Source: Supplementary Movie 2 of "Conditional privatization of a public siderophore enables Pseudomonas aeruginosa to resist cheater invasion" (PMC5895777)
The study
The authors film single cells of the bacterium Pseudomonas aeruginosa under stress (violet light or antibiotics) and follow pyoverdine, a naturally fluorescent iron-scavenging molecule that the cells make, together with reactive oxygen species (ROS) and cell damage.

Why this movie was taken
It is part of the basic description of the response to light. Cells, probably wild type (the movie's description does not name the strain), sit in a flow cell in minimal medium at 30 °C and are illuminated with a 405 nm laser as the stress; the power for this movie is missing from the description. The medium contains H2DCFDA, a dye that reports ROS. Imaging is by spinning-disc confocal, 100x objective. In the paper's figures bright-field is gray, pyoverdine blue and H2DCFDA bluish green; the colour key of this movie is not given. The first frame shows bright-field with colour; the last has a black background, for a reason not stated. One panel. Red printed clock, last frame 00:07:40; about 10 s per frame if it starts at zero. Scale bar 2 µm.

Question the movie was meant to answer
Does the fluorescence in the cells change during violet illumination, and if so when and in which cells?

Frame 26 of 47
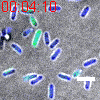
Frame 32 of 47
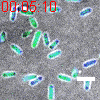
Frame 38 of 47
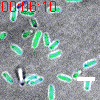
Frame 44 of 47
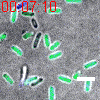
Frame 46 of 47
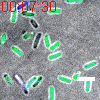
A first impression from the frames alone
Presumed pyoverdine vanishes abruptly while DCF rises and stays. Seen: this rod still has clear pyoverdine-channel signal at 4:20-4:30, almost none at 4:40, and shows DCF from then until 7:30. Nearby rods under the same laser keep pyoverdine signal at 4:40. Known: pyoverdine matures in the periplasm, while cleaved H2DCFDA is expected mainly in the cytoplasm. Inference: the outer membrane may fail before the inner one, making the two signals a two-compartment integrity readout. Sudden iron quenching or a tilt change could do the same.

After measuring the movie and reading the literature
One cell's pyoverdine vanishes, its ROS dye stays
Under violet light, 1 of 12 followed cells lost nearly all its visible iron-scavenger glow within ten seconds while a second dye stayed, which could mean its outer envelope leaked first, but nothing in the movie tests that.

What cannot be tested comes first. This movie has no membrane dye, no periplasmic protein, no iron chelator and no z-stack, and only an overlay of the channels. It can show that a signal vanished, not why.

Violet light first fills these Pseudomonas cells with blue, taken to be pyoverdine, then with green DCF. In one tilted rod, blue fell gradually from 68 to 36 by frame 28, then to 3 at frame 29, and never came back; green rose from 24 to 40 across the same step and stayed between 32 and 60. On one common measure over 12 objects, this rod lost 94% of its blue with green kept. A second tilted rod lost 71%, more slowly and while rocking, and the other ten lost at most 52% in their largest step. Splice, drift and a display cut-off are poor explanations. Saturated overlay colours hide part of the blue where green is strong, but the target reached background at modest green.

The likeliest cause is a sudden outer-envelope breach releasing periplasmic pyoverdine, about 40%. The source's line scan puts pyoverdine at the rim. General damage with bound DCF, or sudden quenching, remain open at about 20% each. Tilt is more worrying than I first thought, since both selective losers are tilted; the target's steady green and position speak against it. I withdraw the bright-field support: the dark core mostly recovered from a dip at frames 27-28, and a looser threshold shows no step. No released halo was seen, which is weak evidence either way.

The order is not general. One cell of a bottom pair loses much of both signals in one step. The long and upper cells lose green abruptly after a gradual blue fade, and the upper one partly regains green before losing it again. A two-compartment readout therefore rests on one clean cell. None of the other five movies can test it: no visible DCF, or 20-minute frames.

The paper uses this movie for ROS within 8 minutes. Its figures give line scans, histograms, averages and end points, and Supplementary Fig. 4 gives an average pyoverdine rise at weaker light; I found no mention of this event. The nearest paper is LL-37 on E. coli, where periplasmic GFP leaves before the inner membrane opens. What would be new is native pyoverdine as the marker, under light, in P. aeruginosa. It is a real single-cell event and a modest lead; a periplasmic protein, propidium iodide and z-stacks at 10-s intervals would decide it.

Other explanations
(1) General envelope damage with some DCF retained by binding, about 20%. For: target DCF is below most neighbours; one cell of the pair loses both signals together. Against: no green drop at the target's event.
(2) Sudden iron quenching or chemical loss of pyoverdine, about 20%. For: ferric pyoverdine is non-fluorescent; the source argues that stress frees iron. Against: nearly complete in 10 s in one cell; untested.
(3) Tilt or focus change, about 12%, raised after a check because both selective losers are tilted. Against: target green did not fall, centroid kept, no recovery in 170 s. A z-stack is needed.
(4) Overlay, unmixing, palette or bleaching, about 8%. For: overlay does suppress blue where green is strong. Against: target falls to background at modest green; bleaching would be gradual and shared; no splice.

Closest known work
PMC5509375 (opened by passages), nearest: LL-37 on E. coli; periplasmic GFP lost over 2-3 min, Sytox Green entry within 5 min, oxidation before inner-membrane opening. Same: a periplasmic signal goes first, with an oxidative signal. Differs: peptide not light, protein marker, membrane dye present. Left as new, if real: native pyoverdine as the marker, violet light, P. aeruginosa, one cell.
PMC5068139 (passages): 405 nm light causes leakage and SYTOX uptake in E. coli; bulk, no membrane order.
PMC8005082 (passages): propidium uptake pronounced only in P. fluorescens at 405 nm; authors argue against rapid disruption.
PMC10873284 (passages): periplasmic pyoverdine, polar under starvation; no abrupt loss in the passages read.
PMC13628624 (abstract only): single-cell permeabilization kinetics in dye-based photodynamic treatment.

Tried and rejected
A check used wrong seed heights for some cells, so its target, upper and tilted traces and fixed box were discarded (redone). The bottom pair merged in tracking, so a fixed box was used. Dark-core shrinkage support withdrawn. Rejected: splice, field-wide step, display floor, movement, a rule for all cells. Measurements against a general order: upper cell fades in blue, then green 49->15 (33->34), back to 48 (41), then 15 (42); long cell green 90->43->16 (41-43) after blue had faded gradually; pair cell loses both; top-left rod fades gradually.

